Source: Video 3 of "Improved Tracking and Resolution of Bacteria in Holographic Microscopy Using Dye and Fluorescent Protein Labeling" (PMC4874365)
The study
The authors use a custom off-axis Mach-Zehnder holographic microscope (0.7 NA objectives, 405 or 488 nm laser) to image live bacteria and microalgae, and test what dyes or a fluorescent protein do to amplitude and phase images. Each hologram records a sample volume; images at chosen z-planes are computed afterwards.

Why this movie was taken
It appears to be the no-dye phase recording of Vibrio alginolyticus, a motile marine bacterium (about 1 × 2 µm, one polar flagellum), paired with a dye-labelled movie. The file has no descriptive caption, so this comes from the text and file order. Single panel, greyscale. Grey level should report phase (optical path difference from cell thickness and refractive index), not fluorescence; the related figure uses −pi to +pi. That figure shows one fixed z-plane at 7 frames per second (0.14 s apart); the movie probably matches, but this is not stated. Some of the 17 frames are repeats. No clock or scale bar is printed.

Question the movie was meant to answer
How do unlabelled bacteria appear in phase images, and does their appearance change as they swim in x, y and z?

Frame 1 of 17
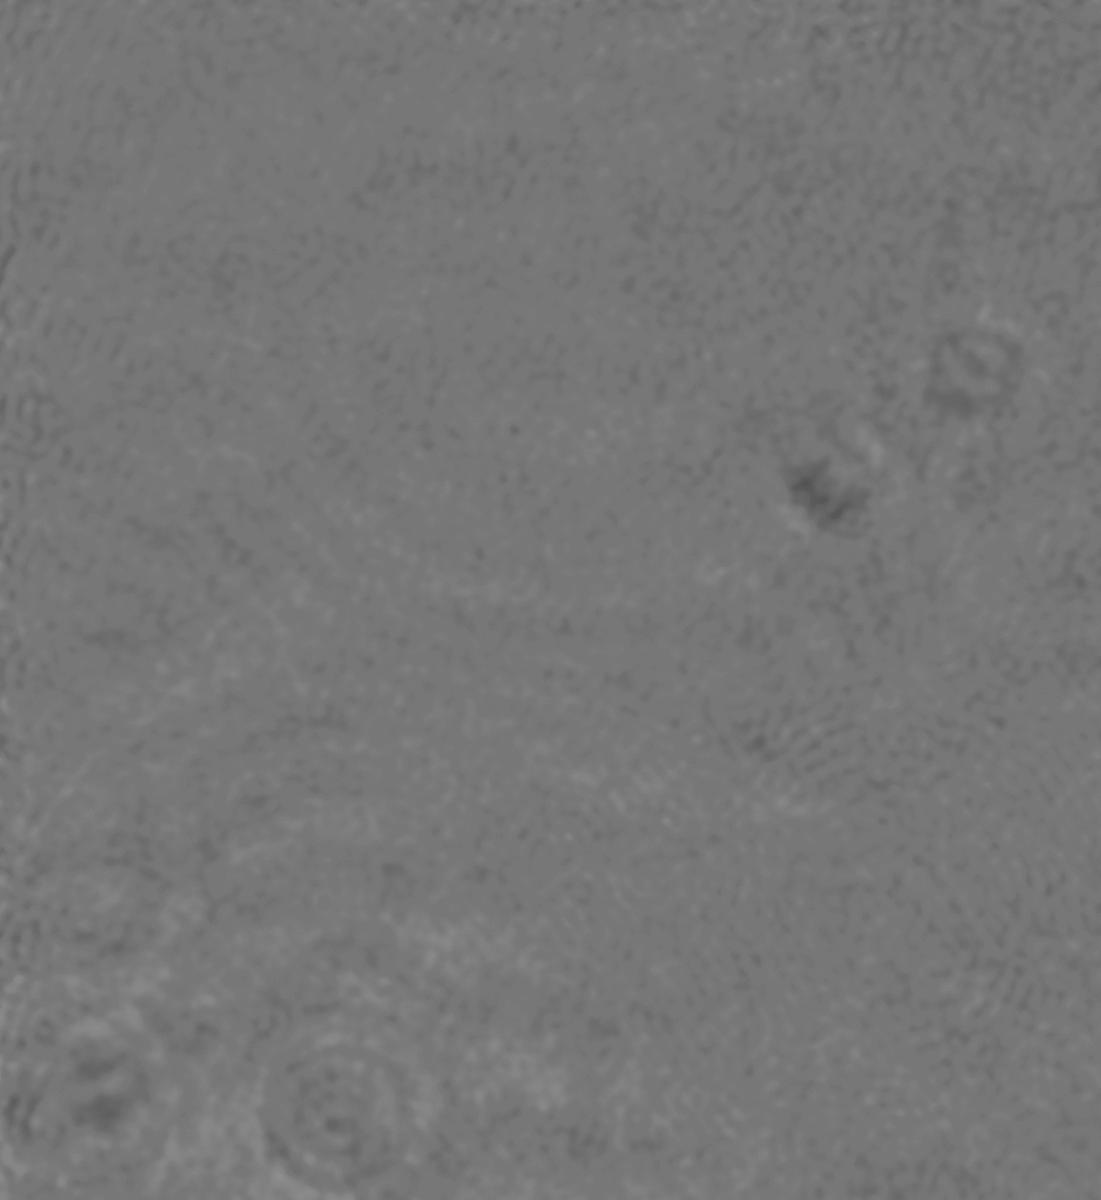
These are probably live, unlabelled Vibrio alginolyticus, marine rods about 1 × 2 µm, each driven by a single sheathed polar flagellum. In other work, sodium ions flowing through the motor's PomA/PomB stator units turn that flagellum. Counterclockwise rotation pushes the cell forward, clockwise rotation pulls it backward, and a flick of the flagellum as forward swimming resumes reorients the cell (PMC4640873). At tens of micrometres per second, a swimmer could cover several body lengths in 0.14 s and easily leave a fixed focal plane. With no dye, contrast comes from the cell itself: protein-rich cytoplasm has a higher refractive index than the medium and delays light. The flagellum is far too thin to expect here. The test is whether so small a delay reveals cells, and how it changes as they move or tilt.

The suspension is sparse, with about four candidate cells apparently spread in depth. One gives a compact, strong phase patch about as expected for a body near the plane. Its close neighbour gives a small ring. Of a distant pair, one gives a small patch crossed by dark and bright bands, about as wide as that ring, so it is probably only slightly out of focus. The other gives wide concentric rings, most simply read as diffraction from a cell far above or below focus, although fixed dust could look similar. Only displacement in later frames will show which are swimming.

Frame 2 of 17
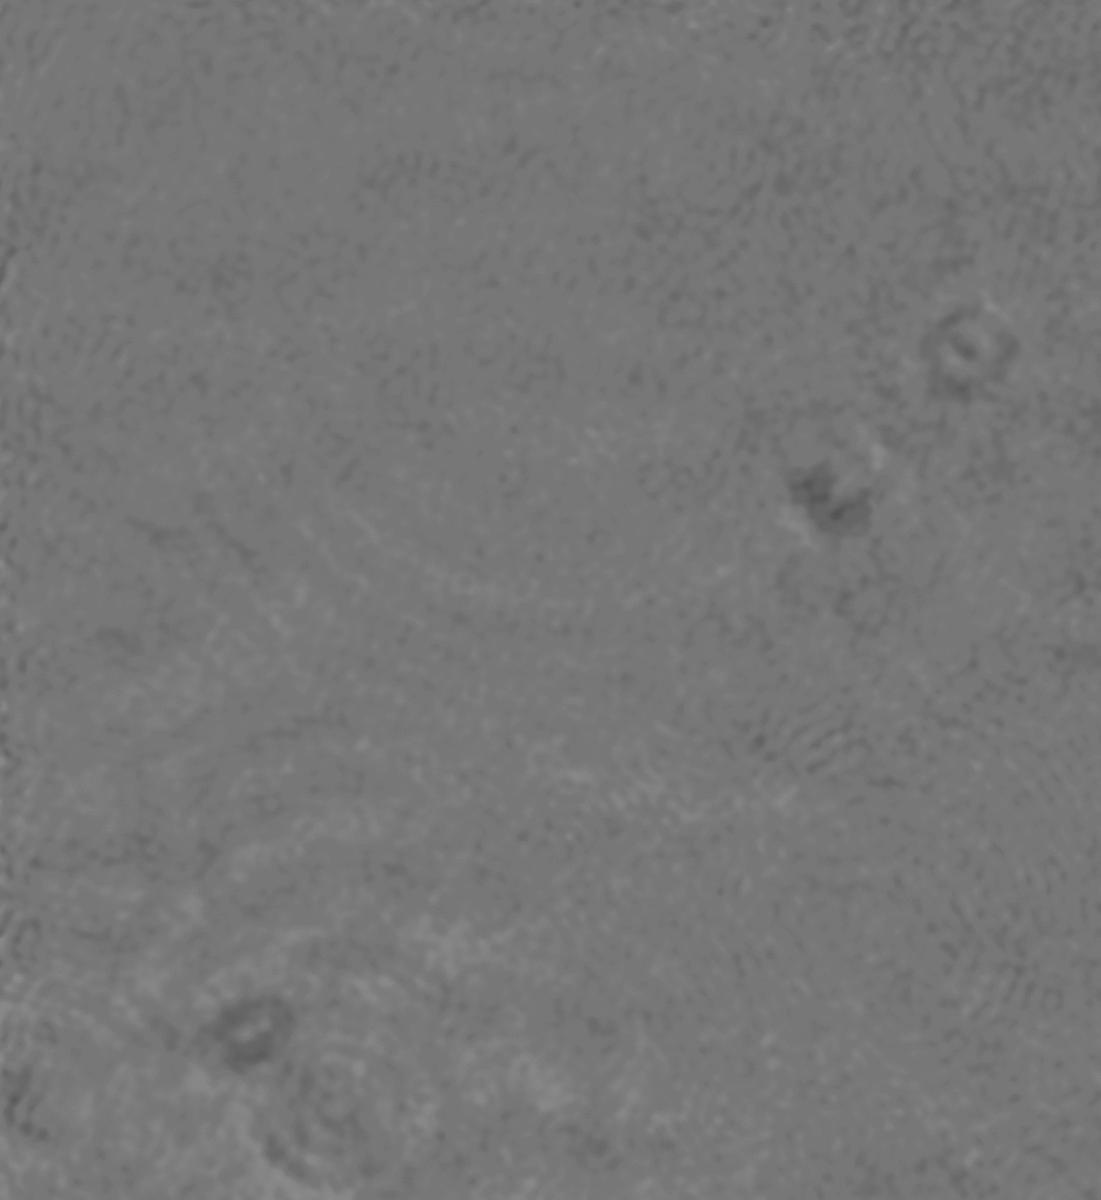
One of the distant pair is now most likely a swimming cell. Its banded patch has gone, and a ring with a bright centre, of about the same size but sharper, lies nearly two of its own diameters away, toward the middle of the field. If this is the same cell, it moved sideways while staying at a similar depth; the change from bands to a closed ring suggests only a small shift in depth or tilt. A jump that large in one 0.14 s step, if that interval applies, fits flagellar propulsion far better than Brownian drift. With only two positions, a second cell arriving as the first left remains possible, and forward and backward swimming cannot be told apart.

The upper ring shifts only a fraction of its width, while the dark spot at its centre deepens. This suggests a small change in depth or tilt, by slow swimming or diffusion. The compact neighbour barely moves, so it may be a stuck or idle cell, or debris. The remaining wide rings stay in place but fade.

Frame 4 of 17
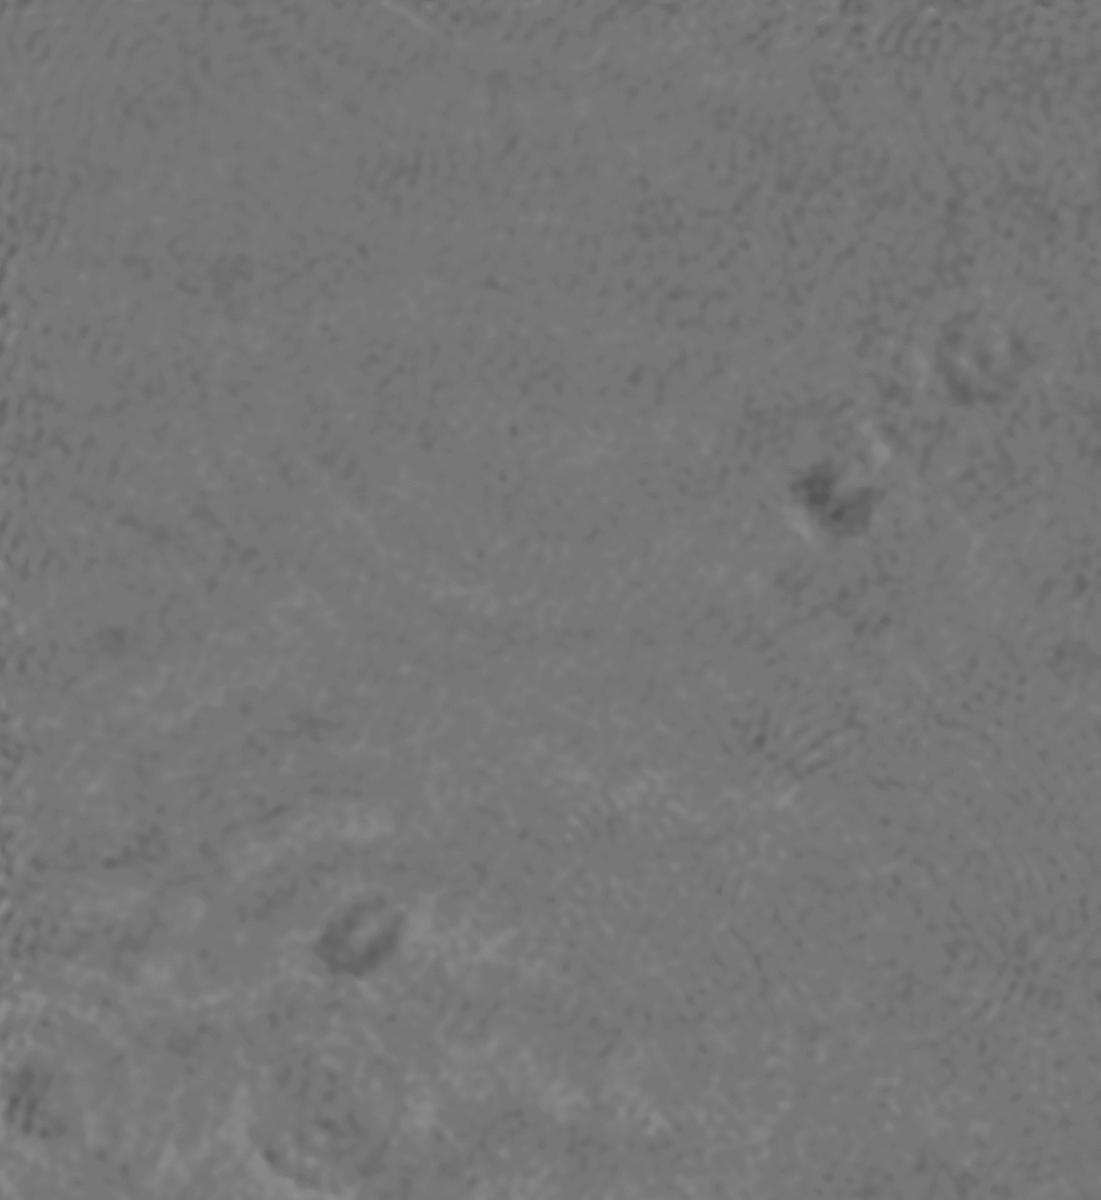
The candidate swimmer keeps swimming, which makes the arrival of a second cell less likely. Its small ring has advanced more than one and a half of its own diameters further toward the middle of the field, with its heading turned by about 17° from the first step. If the ring is at least as wide as the cell, that is several micrometres. Diffusion would move such a rod only about half a micrometre in one or two 0.14 s steps, so a flagellar motor is almost certainly driving it. The ring keeps nearly the same size, so the cell probably stayed at a similar depth. Its pattern and bright centre now stretch roughly along the direction of travel, as expected if the rod lies flatter and swims along its long axis, although a small focus change could contribute.

The upper ring drifts slightly and fades, while its centre stays dark, probably from small changes in depth or tilt without sustained swimming. The compact neighbour keeps both position and internal pattern, strengthening the case for a stuck cell or debris.

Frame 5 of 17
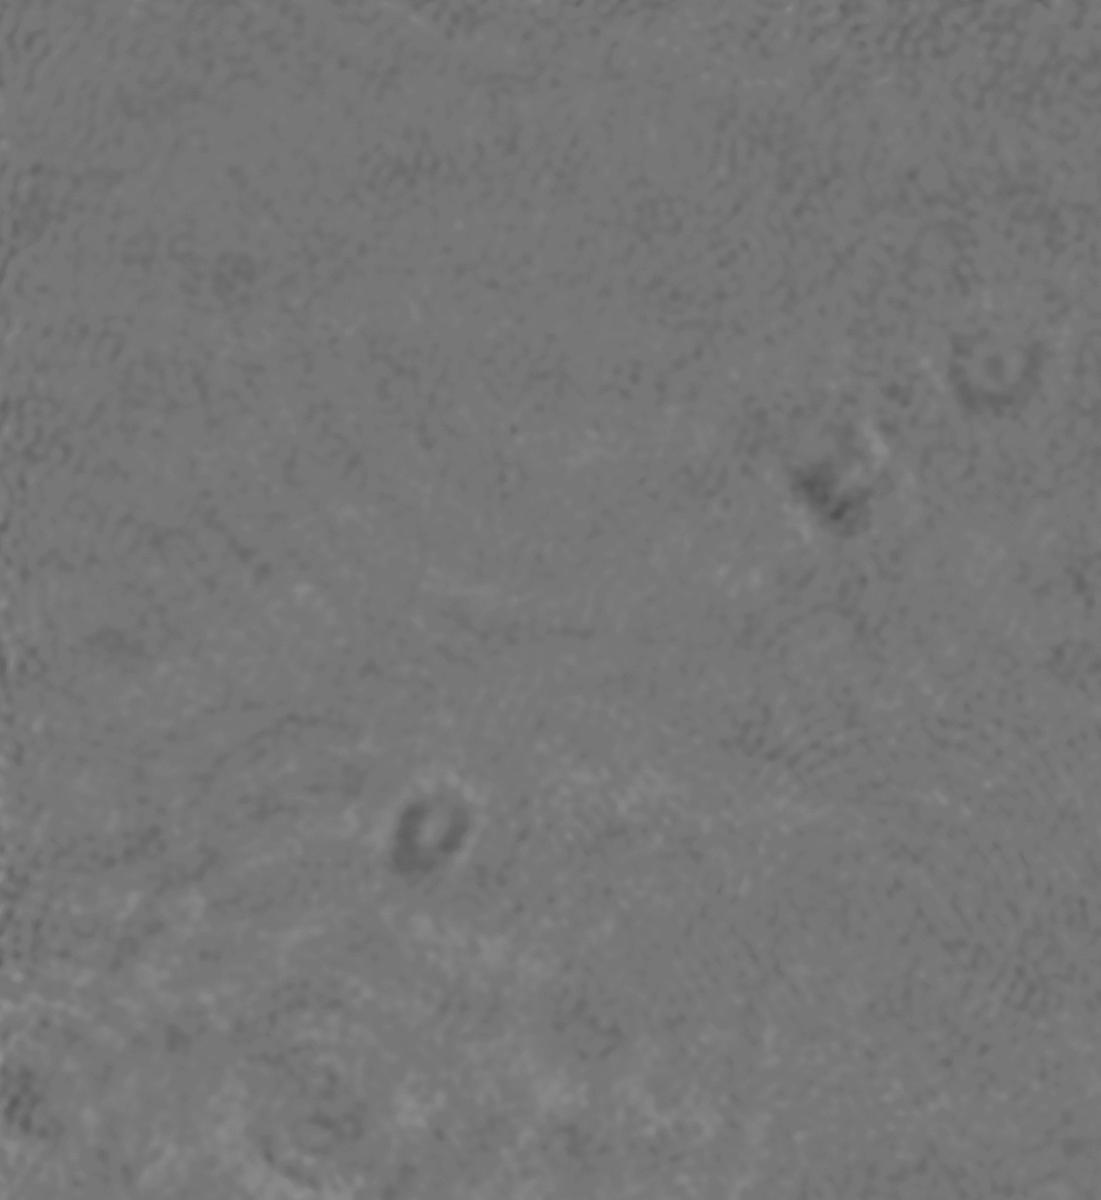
The swimming cell is still propelling itself, advancing about one and a half of its ring's diameters, but its path is bending: the heading has turned by about another 17° in the same sense as before. No reversal or flick appears, as expected if the polar motor keeps turning in one direction, although a very brief one between frames would be missed. In other work, flicks turn the cell by about 90° on average (PMC4640873), so these small, equal turns look more like a curved run, perhaps from a nearby surface or a slightly helical path. Its ring is now darker, tighter and better defined, so the rod has probably moved slightly in depth toward the reconstructed plane; a change in tilt could do the same. The ring's long axis has turned a little and still lies close to the direction of travel, supporting a rod swimming along its length.

The upper ring drifts by about a fifth of its width and regains contrast, consistent with diffusion or weak swimming. The compact neighbour stays in place, but its two dark lobes have partly merged, contrary to my earlier note that its pattern was fixed. It could be an attached cell rocking in place, though background noise may contribute.

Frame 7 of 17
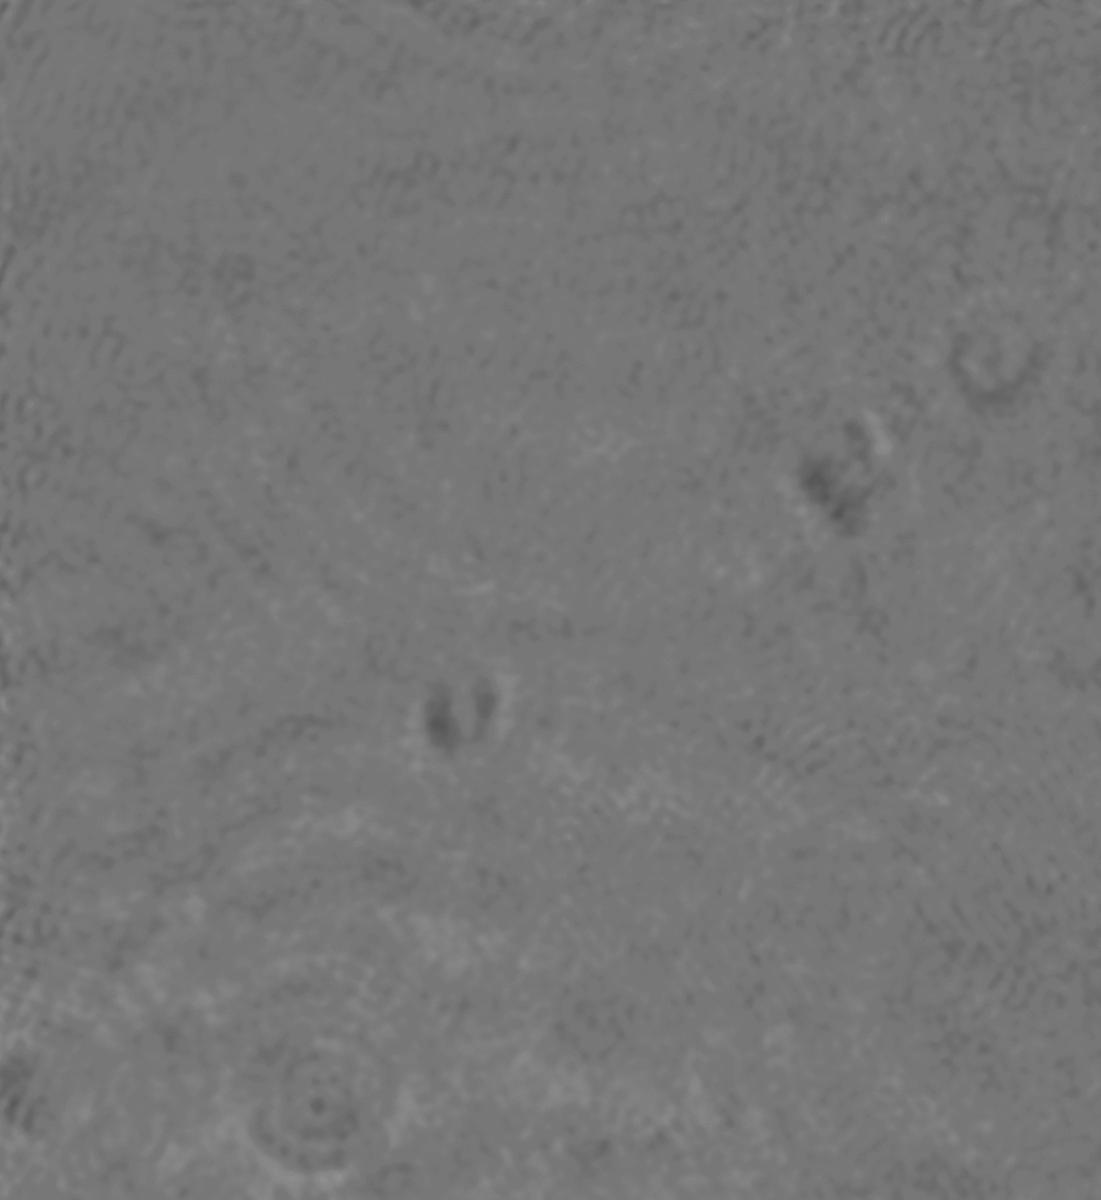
The swimming cell is still under flagellar drive and still turning the same way, by nearly 20°, having moved about one and a half ring diameters, the same size of step as before. No reversal or flick is visible; the bend has built up in equal small turns. Exact repeats fall where a 7-per-second recording padded to 10 per second would put them, so the distinct images are probably evenly 0.14 s apart and the speed nearly steady over these last steps. Its ring has opened at both ends into two dark bands flanking a bright gap, lying roughly along the path. A rod lying flatter near the reconstructed plane could give such side fringes, so the cell probably tilted or changed depth slightly while swimming.

The compact neighbour's lobes have separated again as its long axis turns by several degrees in place, which fits an attached cell rocking. The upper ring hardly moves. The wide rings regain contrast in place around a dark centre, consistent with a non-swimming cell far out of focus, or fixed dust. A very faint disc, about four times as wide as the swimmer's pattern, has appeared beyond the neighbour, on the side opposite the swimmer's entry; it could be another cell far out of focus.

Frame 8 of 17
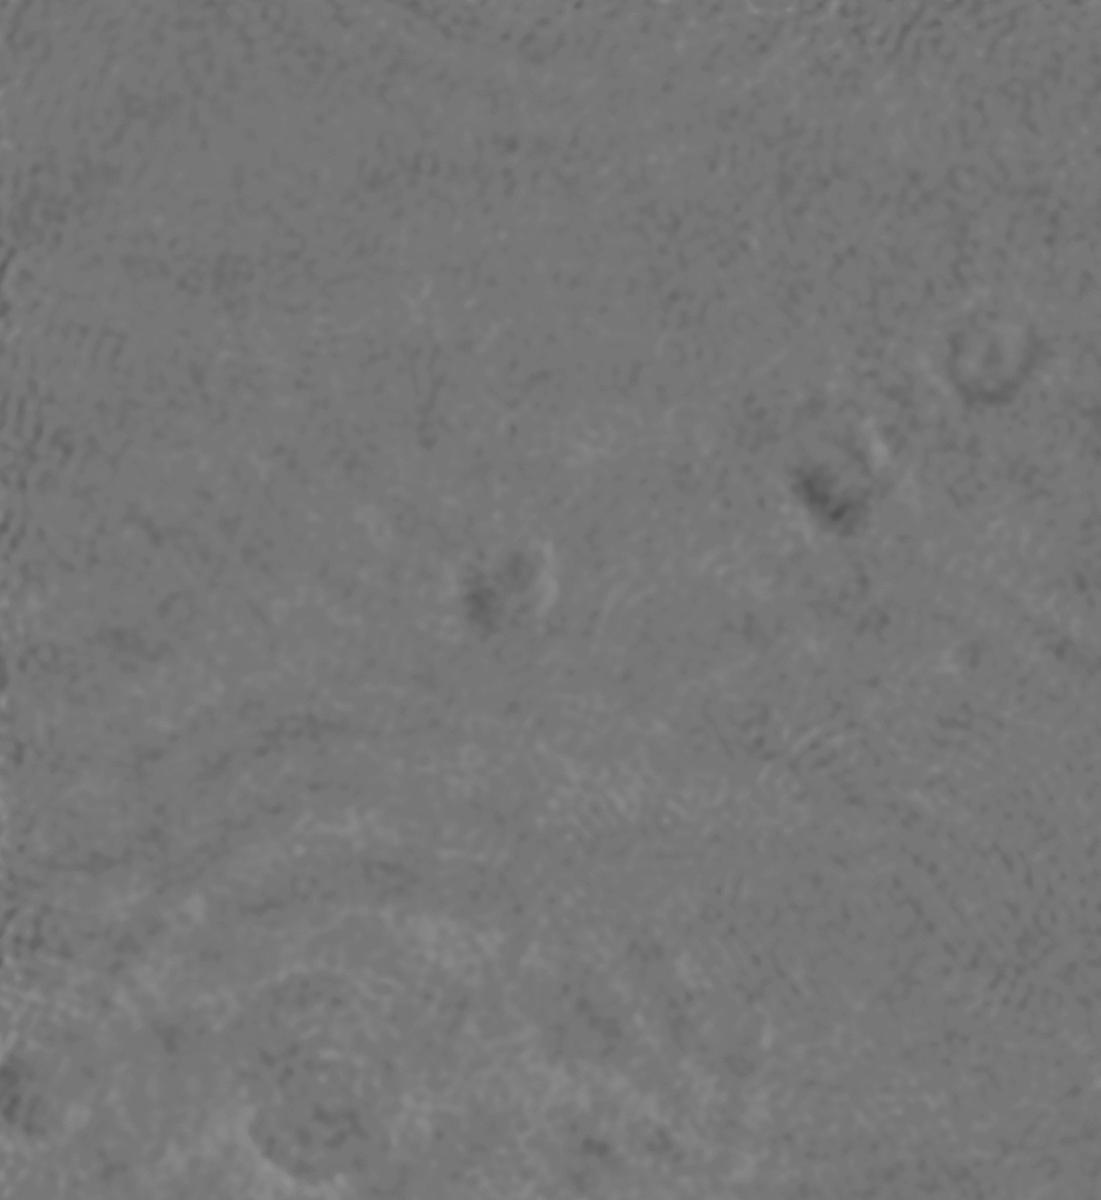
The swimming cell is still under steady flagellar drive, advancing another one and a half or so ring diameters; its turn has stopped and this step is nearly straight, with no visible reversal or flick. Its phase pattern, however, has weakened: the two crisp bands flanking a bright gap have become blurred, partly joined dark lobes with a bright rim along one side. The cell's dry mass cannot plausibly change this quickly, so the rod has more likely shifted in depth or tilt. In what appears to be the amplitude version of this recording, the same cell is a compact bright spot in this frame, which supports a body close to the plane rather than one fading from view.

The faint broad disc has moved well over one step of the first swimmer, so it is most likely a second swimming cell far out of focus, crossing the field the other way.

The first swimmer now resembles its compact neighbour, which also has dark lobes and a bright rim on the same side. This modestly favours the neighbour being an attached or idle cell rather than debris, though the shared rim may be optical. The neighbour stays put while its smaller lobe fades, and the upper ring hardly moves. The distant wide rings lose their centre again without displacement, so that contrast change looks like background fluctuation, not swimming.

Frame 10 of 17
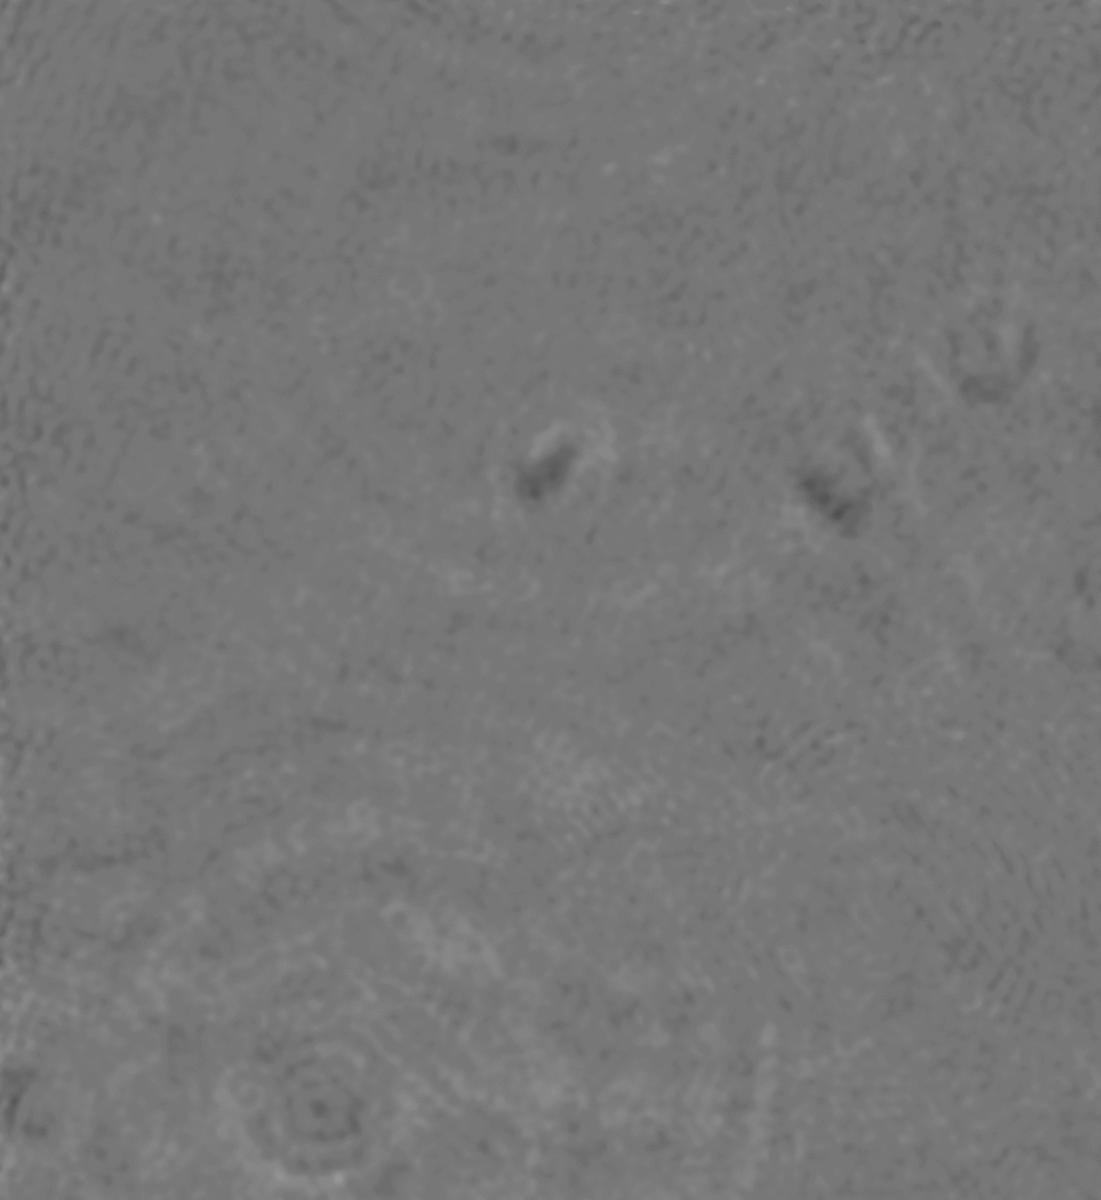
The swimming cell has probably come close to the reconstructed plane while still under flagellar drive. Its blurred lobes have condensed into one dark, elongated patch, roughly twice as long as wide, as expected for a 1 × 2 µm rod whose dense cytoplasm delays light. This quick return of contrast supports a depth or tilt change behind the earlier weakening. The cell advanced about as far as in the last step, with its heading easing back by some 8° and no visible reversal or flick. If the patch is a 2 µm body and the interval is 0.14 s, that is very roughly 25 µm/s. The body sits perhaps 25° off its path, possibly from wobble against the rotating flagellum, though residual defocus could skew the shape.

The second, faint swimmer keeps crossing the field the other way as a broad disc. It covers more ground in this step than the first, so its motor is probably driving it faster across the plane.

The compact neighbour stays put. Both it and the first swimmer have a bright rim on the same side although their long axes differ by about a right angle, so that rim is probably optical and weaker evidence that the neighbour is a cell. The upper ring holds position, and the distant rings again regain their centre in place.

